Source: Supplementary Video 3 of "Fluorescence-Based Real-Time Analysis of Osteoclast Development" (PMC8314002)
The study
The authors develop fluorescence assays to follow primary mouse bone marrow cells differentiating in culture into osteoclasts, the multinucleated cells that resorb bone, and test the assays against macrophage cultures.

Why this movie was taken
It is a long time-lapse of the co-culture assay FRAMCO1.2. Marrow cells of two genotypes are mixed 1:1. mTmG cells express membrane-targeted tdTomato (red) and switch to membrane-targeted eGFP (green) only if Cre recombinase acts on their transgene. Ctsk-Cre cells carry no fluorophore and make Cre from the cathepsin K gene, so green requires Cre and mTmG in one cell. Top row (MPh): macrophage co-culture, M-CSF only. Bottom row (OC): osteoclast co-culture, M-CSF plus RANKL. Columns: red (tdTomato), green (eGFP), merge. Confocal imaging system, 37°C, 5% CO2, one image every 60 min; background bleaching was corrected. The printed clock gives hours since RANKL was first added, 60:00 to 146:00. Scale bar 100 µm (shown in the first frame).

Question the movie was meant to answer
Do red and green fluorescence, and the shape and size of the cells, change over time in each culture, and if so when and in which cells?

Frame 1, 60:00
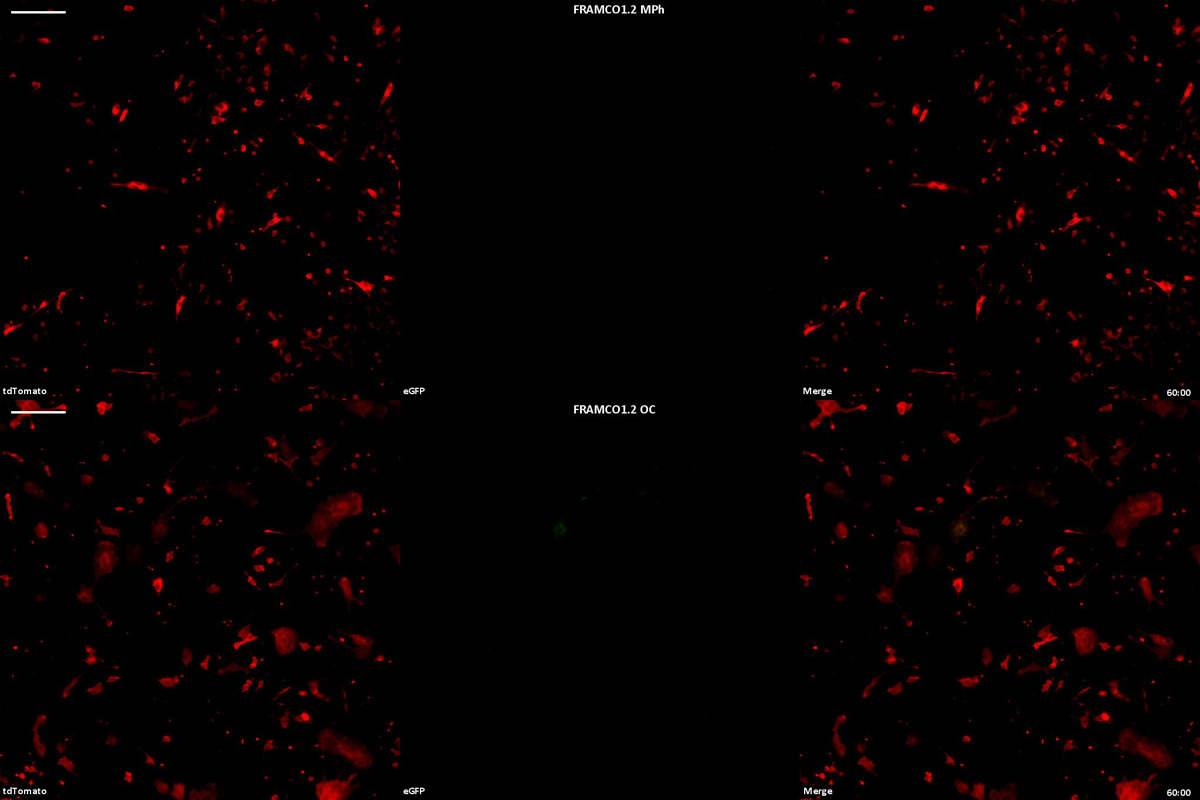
Marrow-derived macrophage precursors survive and multiply on M-CSF; adding RANKL is known to drive them through NFATc1 toward fusion and cathepsin K expression. Here half the cells carry the mTmG reporter and show membrane tdTomato, while their Ctsk-Cre partners are invisible, so apparent gaps may hold cells. When the two types fuse, Cre made from the cathepsin K gene can enter mTmG nuclei and cut out the tdTomato cassette, allowing eGFP to be made. eGFP therefore reports mixed fusion plus osteoclast gene activity, with a lag for recombination and protein synthesis. Fusion between two mTmG cells stays eGFP-negative.

At 60 h, the M-CSF culture holds small round and spindle-shaped tdTomato cells with no evident eGFP, as expected of unfused macrophages. The RANKL culture is already differentiating: among similar small cells lie broad, spread ones, the largest about 100 µm long, probably multinucleated, though nuclei are unlabelled. Their tdTomato is often dimmer, perhaps because unlabelled partners diluted it or because they are flatter. One cell with a long process shows faint eGFP alongside tdTomato, suggesting recent recombination, since existing tdTomato protein outlasts its excised gene. The next hours should show whether such cells multiply, enlarge and brighten.

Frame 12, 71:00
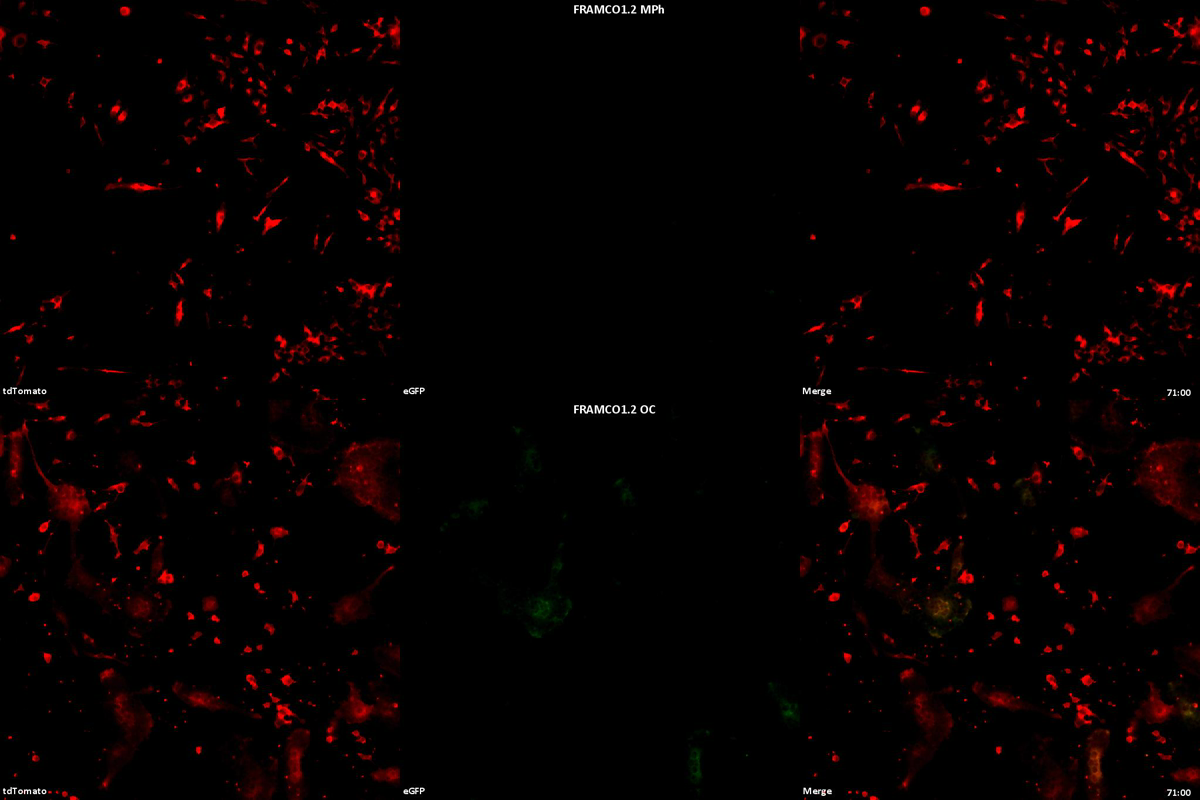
In the RANKL culture, more fused cells are now producing eGFP, so Cre has reached and recombined the mTmG reporter in several of them. The signal stays sparse and barely detectable until about 66 h, then builds to roughly half a dozen weakly positive cells. The brightest, over 100 µm across, carries eGFP around its body and out to its ruffled margin, while tdTomato persists mostly centrally, as expected if old protein remains while new membrane protein is added. Both reporters there outline a cluster of dark, nucleus-like rings, so this cell is probably multinucleated. From about 66 h a broad bridge joins it to a tdTomato-rich giant with only weak eGFP; by 71 h that giant has drawn away on a thinning strand, so the two may be incompletely separated parts or brief partners.

The large cells are also highly motile. One near the edge of the field changes from an elongated body to a tailed one, then to a broad sheet, probably by cytoskeletal remodelling and further fusion, though individual mergers cannot be resolved at these intervals. It still lacks evident eGFP, so size alone does not predict recombination: it may have fused mainly with mTmG cells, or Cre may not have acted yet.

The M-CSF macrophages stay small, round or spindle-shaped and eGFP-negative, even where they crowd together. Without RANKL they should neither fuse nor strongly express cathepsin K, so this control does not show which of the two steps is missing.

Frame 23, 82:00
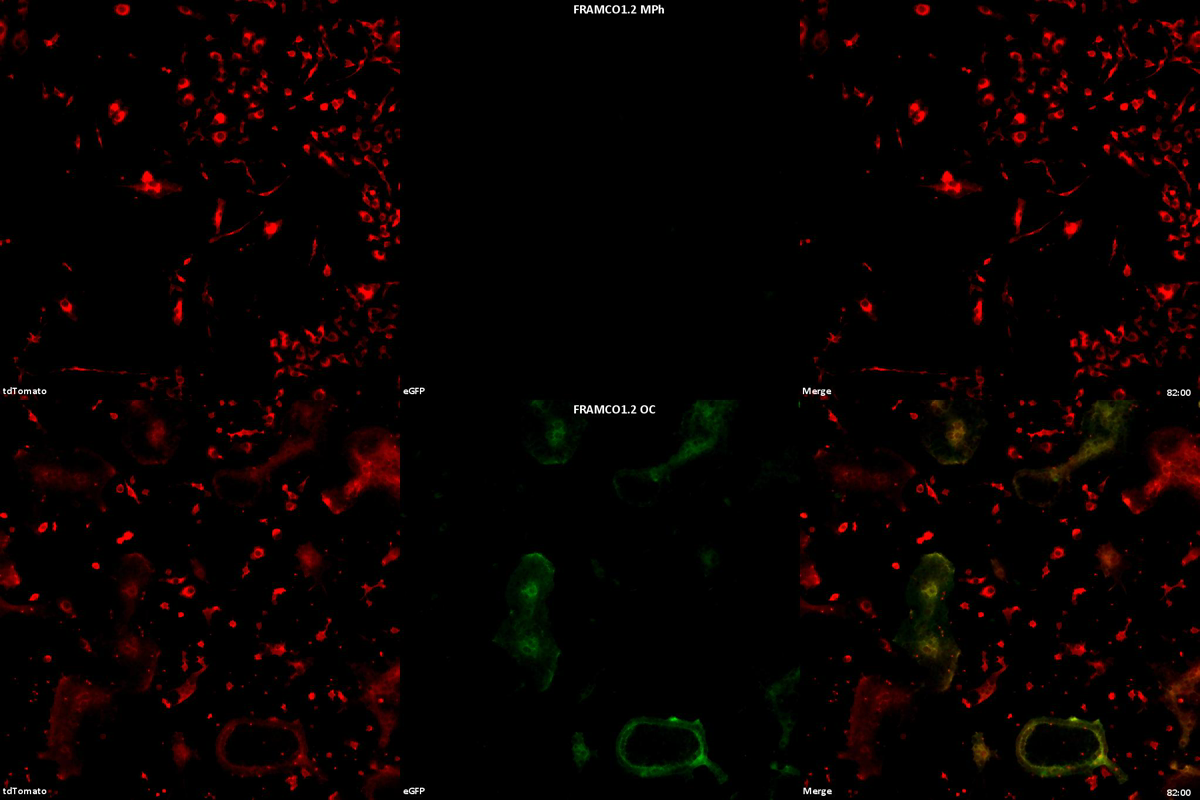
Recombined osteoclasts are now making eGFP strongly, with the culture's signal rising about threefold between 77 and 82 h. The order is telling: the cell near the upper border already forms a large tdTomato-outlined loop at 75 h, but shows clear eGFP only from about 78 h, and a second loop near the lower edge is outlined mainly by tdTomato at 74 to 77 h before eGFP fills its rim at 79 h. Cell enlargement therefore precedes the strong reporter by hours, fitting fusion followed by Cre action and eGFP accumulation. A fusion partner that already makes eGFP could also speed the change.

These cells keep reshaping. The central eGFP-positive cell contracts around one cluster of nucleus-like rings by 77 h, then elongates as the rings part into two bright zones; its narrow waist leaves open whether it is one cell or two in contact. The brightest cell is a ring, perhaps peripheral cytoplasm around a very thin centre or a true opening.

Other large cells remain tdTomato-only, including one at the edge packed with similar rings, so a multinucleated cell can still lack visible eGFP. Small tdTomato cells persist around them. The M-CSF macrophages stay small and eGFP-negative, so the switch still tracks RANKL-driven differentiation.

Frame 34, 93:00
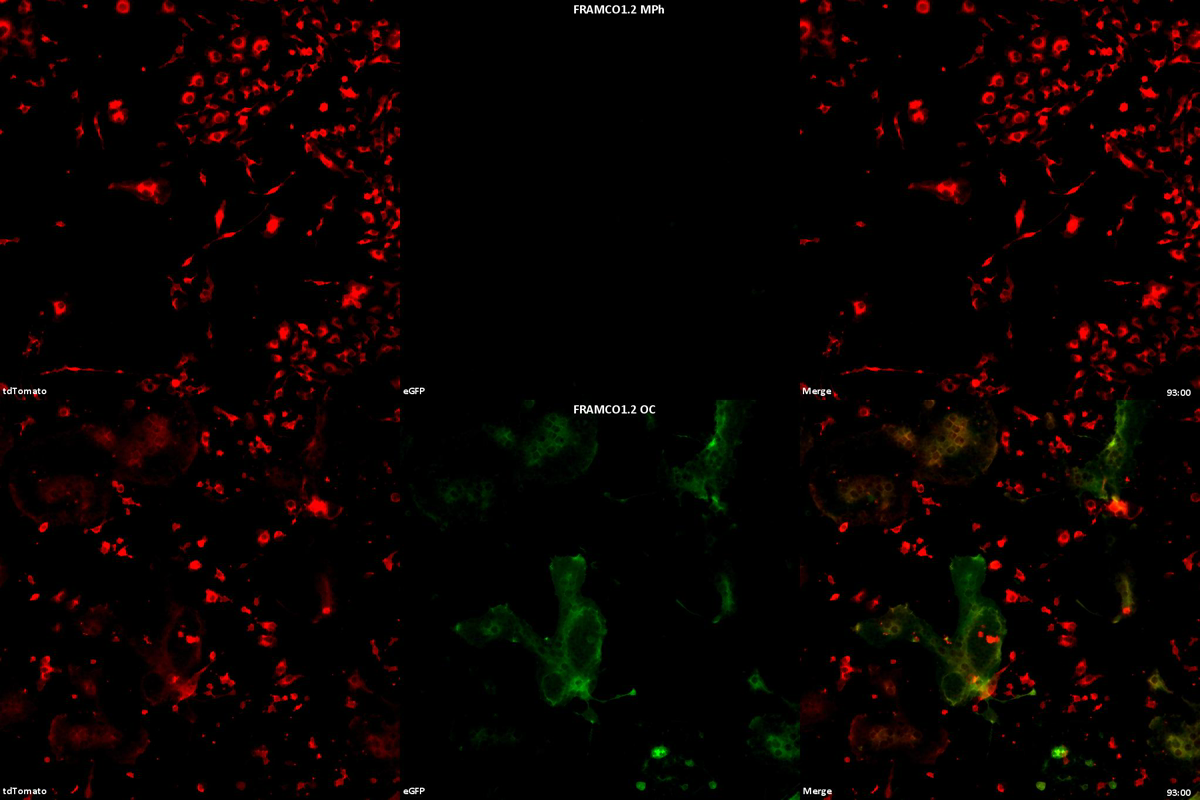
The osteoclasts are in rapid turnover: some enlarge and switch reporter while others collapse. The giant at the upper border spreads, and by 86 to 88 h its centre holds many dark round profiles outlined by tdTomato and eGFP, probably nuclei ringed by labelled internal membranes. Its neighbour, tdTomato-only at 82 h, now has a similar cluster and weak eGFP, so at least one apparently unswitched giant was simply late.

The central cell's signal shifts toward eGFP, as expected if old tdTomato is degraded without replacement. It stays broad until about 91 h, then branches into arms and bright-rimmed loops, and at 92 h a small ring-containing eGFP-positive neighbour joins its lower end, by contact or fusion. At the edge of the field a small cell with one nucleus-like ring draws out of a many-ringed osteoclast on a thinning neck and is free by 93 h, probably by fission.

The ring-shaped osteoclast fills its centre with a dim eGFP sheet from 86 h and spreads until 91 h; by 92 h only rounded bodies and scraps remain, suggesting sudden death and fragmentation. The bright tdTomato giant at the edge collapses between 84 and 85 h to a compact core beside a fading tdTomato footprint, perhaps dying too. eGFP signal stays with this core and far exceeds that of equally bright macrophages, so it is probably weak eGFP gathered by the collapse.

The M-CSF macrophages remain small and eGFP-negative.

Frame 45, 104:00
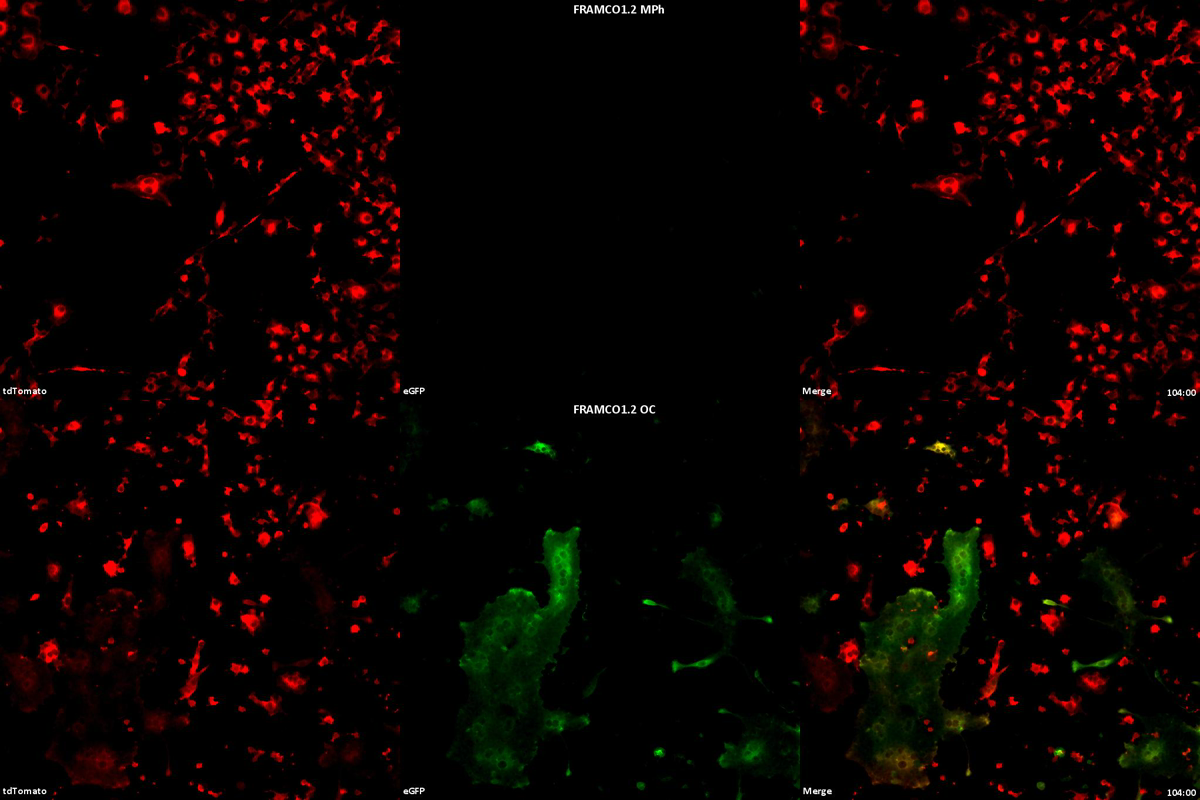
The osteoclasts are both dying and fusing. Between 94 and 95 h the two giants near the upper border collapse into compact bodies, one leaving a ring of remnants, the other two lobes joined by a strand; in the same hour an eGFP-rich, many-ringed giant at that border vanishes, leaving only fine threads in view. Such abrupt retraction suggests death, and three losses together suggest a shared trigger, though none is visible. The compact bodies' sudden brightness in both channels probably reflects concentrated membrane rather than new eGFP, and it fades by 100 h.

The central osteoclast instead grows. Its arms consolidate, and at about 98 to 100 h it joins the tdTomato-rich giant below. eGFP then extends through that giant's territory, past many dark nucleus-like profiles, within a few hours. This fits osteoclast-osteoclast fusion, with existing eGFP membrane mixing faster than fresh recombination could supply it. The lower end keeps more tdTomato, so mixing may be incomplete, though overlapping sheets remain possible. A small body parted from the central cell's lower arm by 98 h also joins the giant's flank from 100 h.

Another eGFP-positive cell draws out thin, bulb-tipped arms. The small single-ringed cell beside it, freed near the edge earlier, touches its arms at about 101 h and is then tied to it on and off by threads. The M-CSF macrophages remain small and eGFP-negative.

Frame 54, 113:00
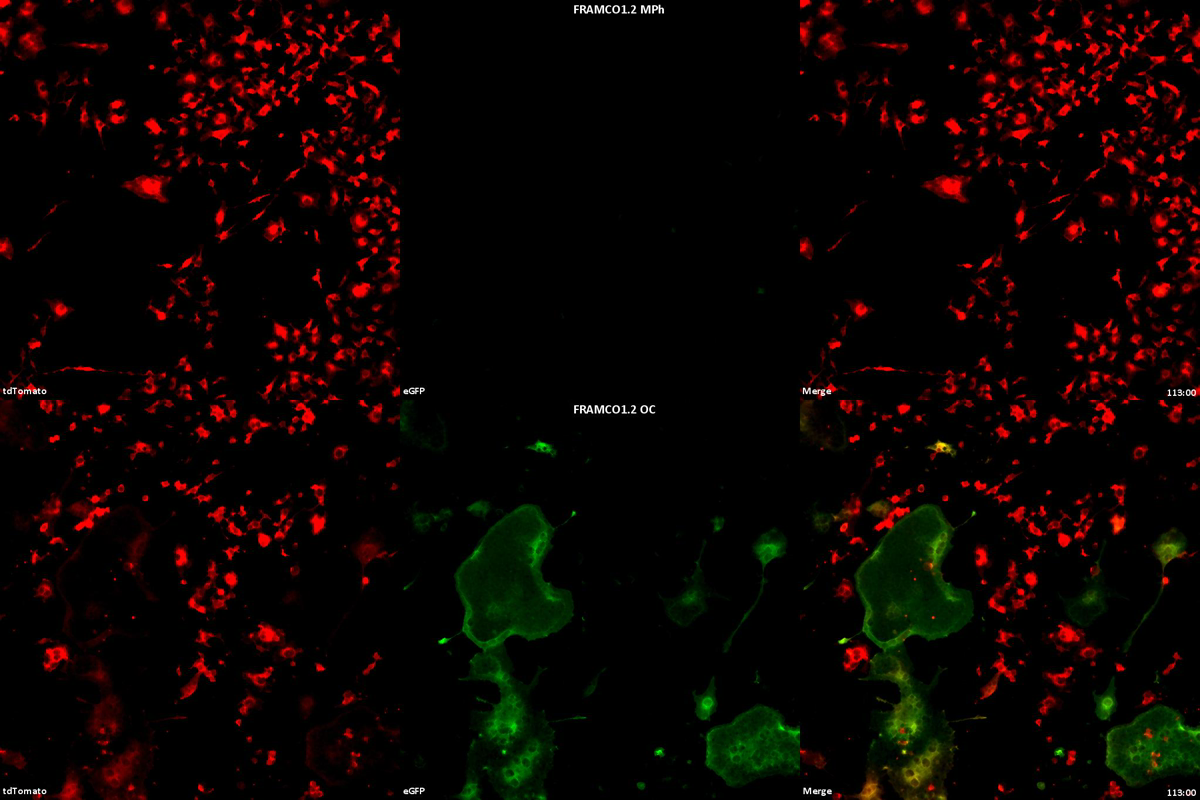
The osteoclasts are pulling apart and rejoining, so cell identity is fluid. By 108 h the arm of the central giant has separated from its rounded shoulder. At 110 h the two form an arch, and by 112 to 113 h they make one broad, thin eGFP sheet with a smooth, bright rim, probably by re-fusion and spreading.

The lower part keeps more tdTomato and its cluster of nucleus-like rings, and by 113 h meets the sheet only at a narrow neck. This weakens the earlier claim of complete fusion: the giant was either partly fused and is now dividing, or was always overlapping cells. Osteoclast fission is known from other work [PMC3349023], but these intervals cannot prove it.

The thin-armed cell also stretches into a dumbbell and resolves into two bodies. One sends a long tail to the small single-ringed eGFP-positive cell at 110 to 111 h; by 112 h that tether has let go, leaving the tail on the larger body. Near the lower edge, another osteoclast spreads into a strongly eGFP-positive cell with many ring profiles and little tdTomato, consistent with advanced replacement of old reporter. The M-CSF macrophages remain small and essentially eGFP-negative.

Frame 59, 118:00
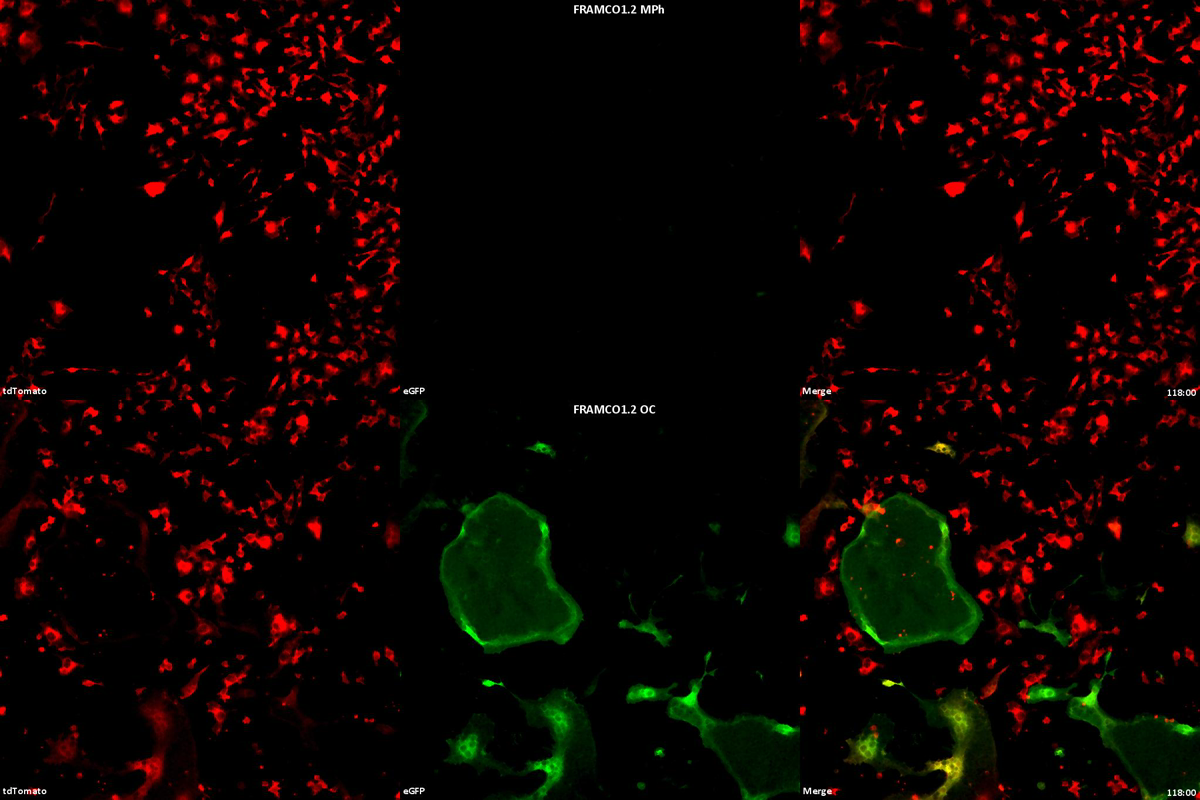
The osteoclasts are separating as well as merging. The neck between the central sheet and the tdTomato-rich cell below thins to a thread at 114 h and is broken at 115 h; a fine, beaded thread spans the gap once more at 117 h and is gone by 118 h, so these linked or adherent neighbours part slowly. The lower cell bends into a crescent and by 118 h is drawing out into two ring-containing bodies, each with both reporters, joined by a tapering strand; its long trailing arm shrinks to a bright remnant on a thread. This fits fission in progress, or one cell stretched between two holds.

The freed sheet fills in part of its concave side and holds a smooth, eGFP-rich rim, probably folded membrane at a well-attached edge. Such cells often have a peripheral podosome belt, but actin is unlabelled here.

The osteoclast near the lower edge spreads and extends an arm that meets the small eGFP-positive cell by 117 to 118 h, possibly starting fusion. The tailed cell moves off, leaving its tail behind.

The M-CSF macrophages remain eGFP-negative; one larger cell rounds up.

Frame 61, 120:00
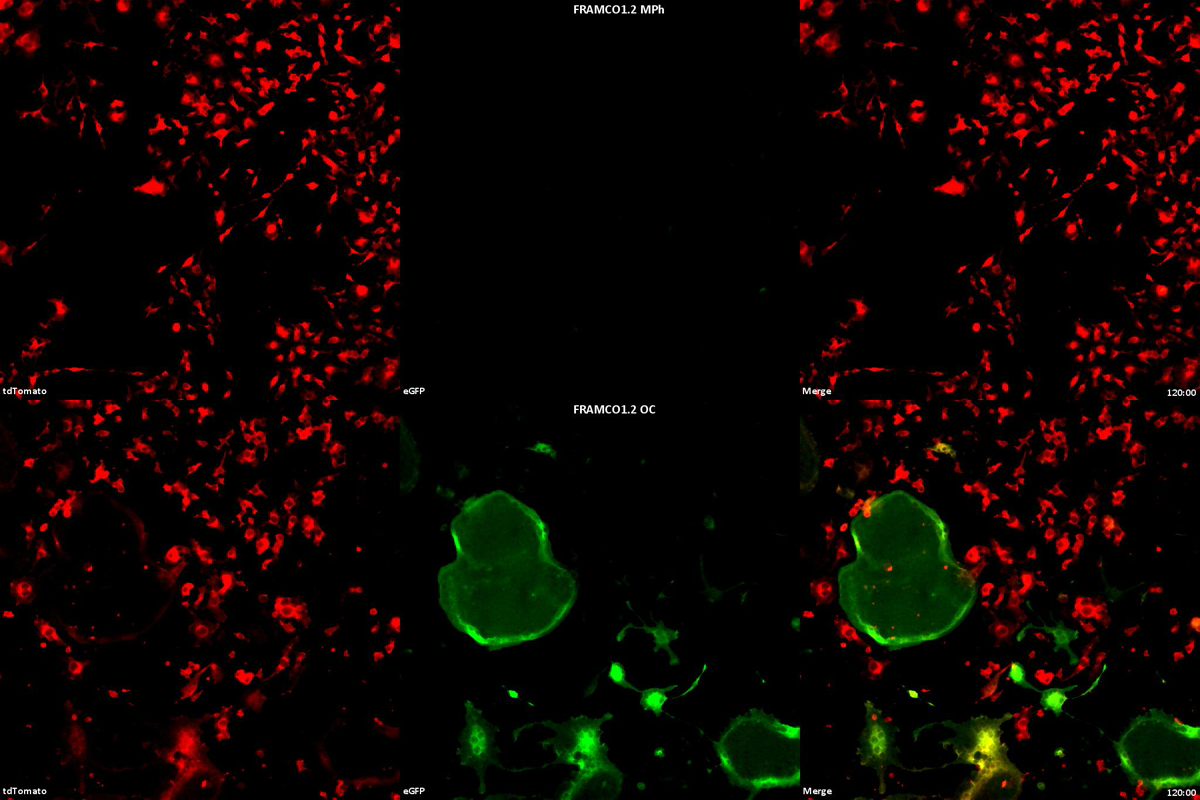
The osteoclasts are remodelling quickly by retraction, and one large cell has shed its arm. By 119 h the cell near the lower edge has parted from its eGFP-rich arm, apart from a fine thread, and rounded up behind a bright rim of its own. The arm contracts into a compact body trailing a curved process, beside the small eGFP-positive neighbour it had touched; by 120 h a thin strand joins these two. The arm has therefore kept its new contact while losing most of its hold on the parent, which fits fission with fusion to the neighbour beginning, or simply uneven adhesion. Their brightness probably reflects thicker, gathered membrane rather than new eGFP synthesis.

The central osteoclast withdraws its pointed corner by 119 h and is indented on both sides by 120 h. Uneven adhesion and actomyosin tension could produce this waist, but it remains one continuous sheet. A tdTomato-positive cell now overlaps its bulging margin; contact alone does not show fusion.

The two dual-reporter bodies below it contract into spiky shapes but stay tied by a thin strand, so their division is not complete. The M-CSF macrophages remain small and essentially eGFP-negative.

